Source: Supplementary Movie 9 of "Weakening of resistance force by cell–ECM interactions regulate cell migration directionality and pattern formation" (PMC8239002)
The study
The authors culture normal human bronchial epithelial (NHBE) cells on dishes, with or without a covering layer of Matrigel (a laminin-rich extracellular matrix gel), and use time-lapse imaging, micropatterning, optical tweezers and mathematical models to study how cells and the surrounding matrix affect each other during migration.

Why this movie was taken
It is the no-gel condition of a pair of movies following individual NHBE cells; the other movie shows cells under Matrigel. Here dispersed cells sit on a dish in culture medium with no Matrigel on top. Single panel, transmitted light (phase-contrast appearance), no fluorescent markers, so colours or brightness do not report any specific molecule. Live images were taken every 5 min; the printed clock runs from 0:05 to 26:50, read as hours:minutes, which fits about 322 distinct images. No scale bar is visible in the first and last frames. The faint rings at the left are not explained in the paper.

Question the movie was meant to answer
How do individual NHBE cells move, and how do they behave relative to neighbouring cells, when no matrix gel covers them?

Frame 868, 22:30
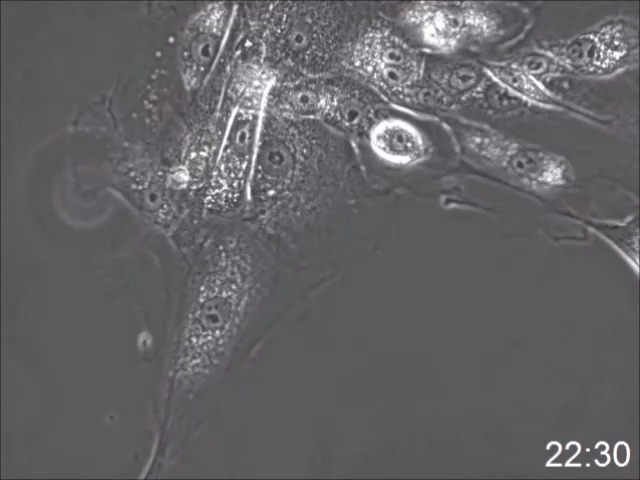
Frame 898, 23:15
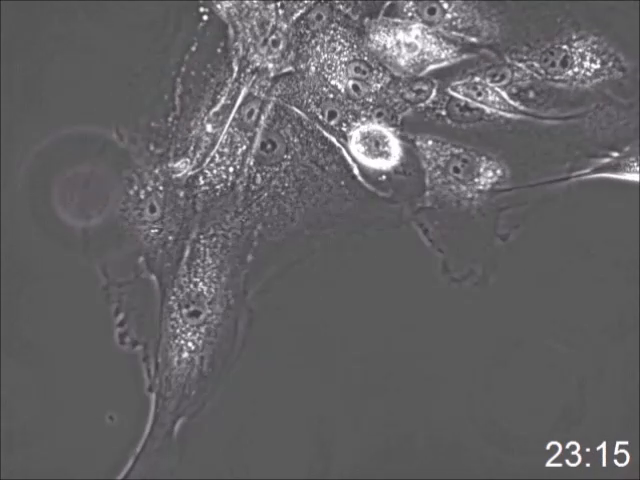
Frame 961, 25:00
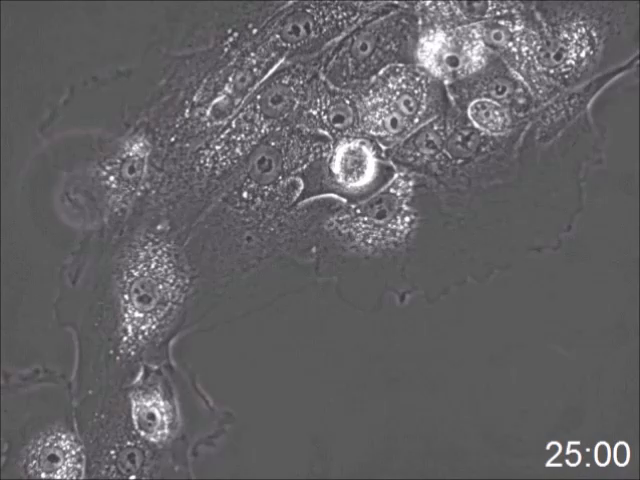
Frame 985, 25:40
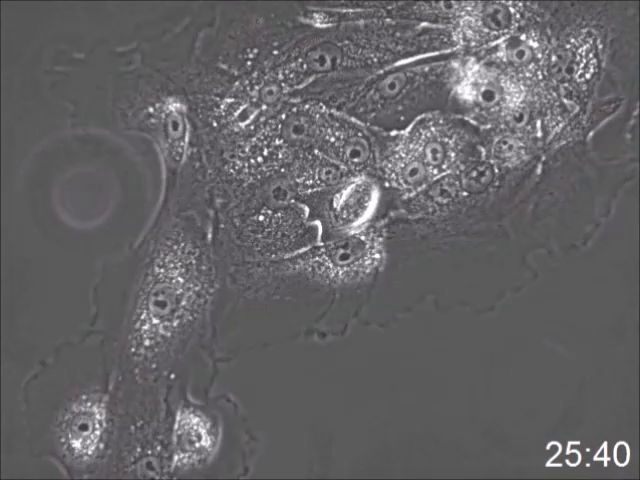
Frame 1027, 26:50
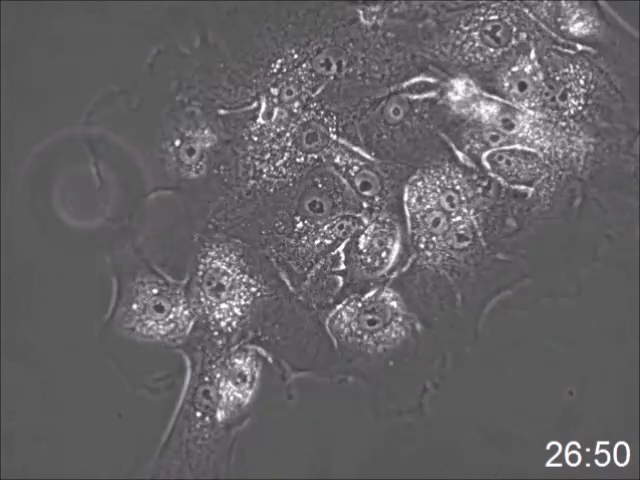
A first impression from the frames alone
Neighbours advance on the rounded cell as separate curved lobes across a smooth dark zone. Frames: the rounded cell sits beside a smooth, granule-free zone bordered by bright edges at 23:50 to 25:00. The left boundary breaks into several small convex lobes that advance by 25:40 to 26:50, unlike the broad ruffled lamellae on free edges. Inference: neighbours may be overgrowing its thin spread margin, with pinning adhesions giving the scallops. An early or failed cell-in-cell (entosis-like) engulfment is a more speculative reading.

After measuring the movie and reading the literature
Scalloped cell border drifts with its neighbour
At one border in one movie, scallops between a temporarily rounded airway cell and its neighbour were, over the 45 minutes measured, mostly carried along with the moving neighbour rather than advancing over the rounded cell, which later flattened again.

This rests on one border in one movie, and no label shows which cell owns the bright edge or which lies on top. Those tests cannot be run here.

Late in the no-gel movie a rounded bronchial cell sits in a moving cluster, with a smooth zone and then granular neighbours on its left. The scalloped border is real: it appears in successive distinct images and in the printed still at 26:00. One broad arc is present at 23:50, a second lobe by about 24:50, a third after 26:15, and the broad arc narrows from about 50 to 20 px.

Most of the apparent advance is shared movement. From 25:20 to 26:05 the cusp between lobes moves about 43 px, alongside the neighbour's nucleus, while the distance from that nucleus to the rounded cell stays 78-80 px. Other nuclei go elsewhere, so this is not drift. The main lobe stays 30-41 px from the rounded cell's centre, apart from one faulty fit. Against this, the smaller lobe closed 14 px, the cusp 7 px in x, and the nucleus about 11 px before 25:20. Some overgrowth therefore remains possible. Long-lived anchors on the dish are unlikely.

The smooth zone is probably the rounded cell's thin margin, because its outline travels with the cell at frames 869-917. Texture supports this only weakly: most bare-dish samples are smoother, but two of five approach or overlap the zone's range.

Engulfment is disfavoured. Bright halo pixels fall from 1980 to about 700, and granules and a nucleolus become visible as the cell flattens. Two other rounded cells in the movie also flattened, without paired scallops, so flattening alone does not explain them.

My inferred cause, at about even odds, is a thin margin drawn in and squeezed between moving neighbours. The nearest opened work describes concave arcs between substrate adhesions in single cells (PMC8391736); curved tensile junctions occur in migrating endothelium (PMC8110786). What is left as new is small: one scalloped cell-cell border that kept station with its neighbour.

The paper prints the event in Fig. 3a without comment and describes only clustering and meandering. Movie 10, the one other informative movie, showed no such case; Movies 1 and 4 are too coarse, and Movie 7 was not examined. Low interest.

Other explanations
1. Neighbour overgrows the thin margin (first reader): 0.3. For: granular neighbour cytoplasm fills the lobes; B closes 14 px; nucleus closes about 11 px before 971. Against: A does not close and, after 971, the border moves with the neighbour's body. Over or under order cannot be tested in phase contrast.
2. Long-lived anchors on the dish: 0.05. Against: the cusp moved about 43 px (about 49 um) in 45 min with the neighbour nucleus. Short-lived dish adhesions are not excluded.
3. Bare-dish gap being filled: 0.1. For: two bare-hole samples reach 3.4 and 6.3, close to the zone's 4.5-8.5. Against: the other three are 1.0-1.9 and the zone travels with the cell.
4. Entosis or engulfment: 0.03. Against: halo lost, cell flattens, no vacuole or crescent host nucleus seen by the end. A later event outside the movie is untested.
5. Extrusion or death: 0.02. Against: nucleus intact and cell flatter in the last frame.
6. Mitotic rounding: not fully excluded. No division was seen, but a small nucleus beside the cell from about 975 was not traced back.
7. Artefact: duplicates accounted for and drift excluded; halo exaggerates the edge.
Rival 1 can be partly true together with the best explanation.

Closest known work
Nearest opened: PMC8391736 (passages): concave circular actin arcs between adhesion sites in U2OS cells, radius rising with spanning distance. Same: concave arcs meeting at points. Differs: single-cell free edges with substrate anchors. Left as new: only that one such scalloped cell-cell border kept station with a moving neighbour.
PMC8110786 (passages): curved asymmetric tensile junctions between migrating endothelial cells, citing engulfed cadherin fingers. Same: curved cell-cell borders in collective migration. Differs: endothelium, labelled, a junctional scale.
PMC6695441 (passages): cell-in-cell structures in normal cell lines including bronchial BEAS-2B. Differs: no internalisation here.
PMC5505699 (mitotic entosis, search abstract only) and PMC8784505 (cryptic lamellipodia in MDCK, search abstract only): not opened, relevant to rivals only.

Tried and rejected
Circle fits on automatic ridge skeletons fail where corners or branches are included (953, 983 B, 999 B; rms up to 3.3), so no radius-versus-chord law is claimed. Mean grey level of zone against dish is uninformative: background is normalised. The first debris-speck check locked onto wrong pixels; the repeat gave x 107-116, y 413-420 over frames 101-801, but optical dust would look the same, so divergent nuclei were used. Zone area was not segmented because the halo merges with the border.

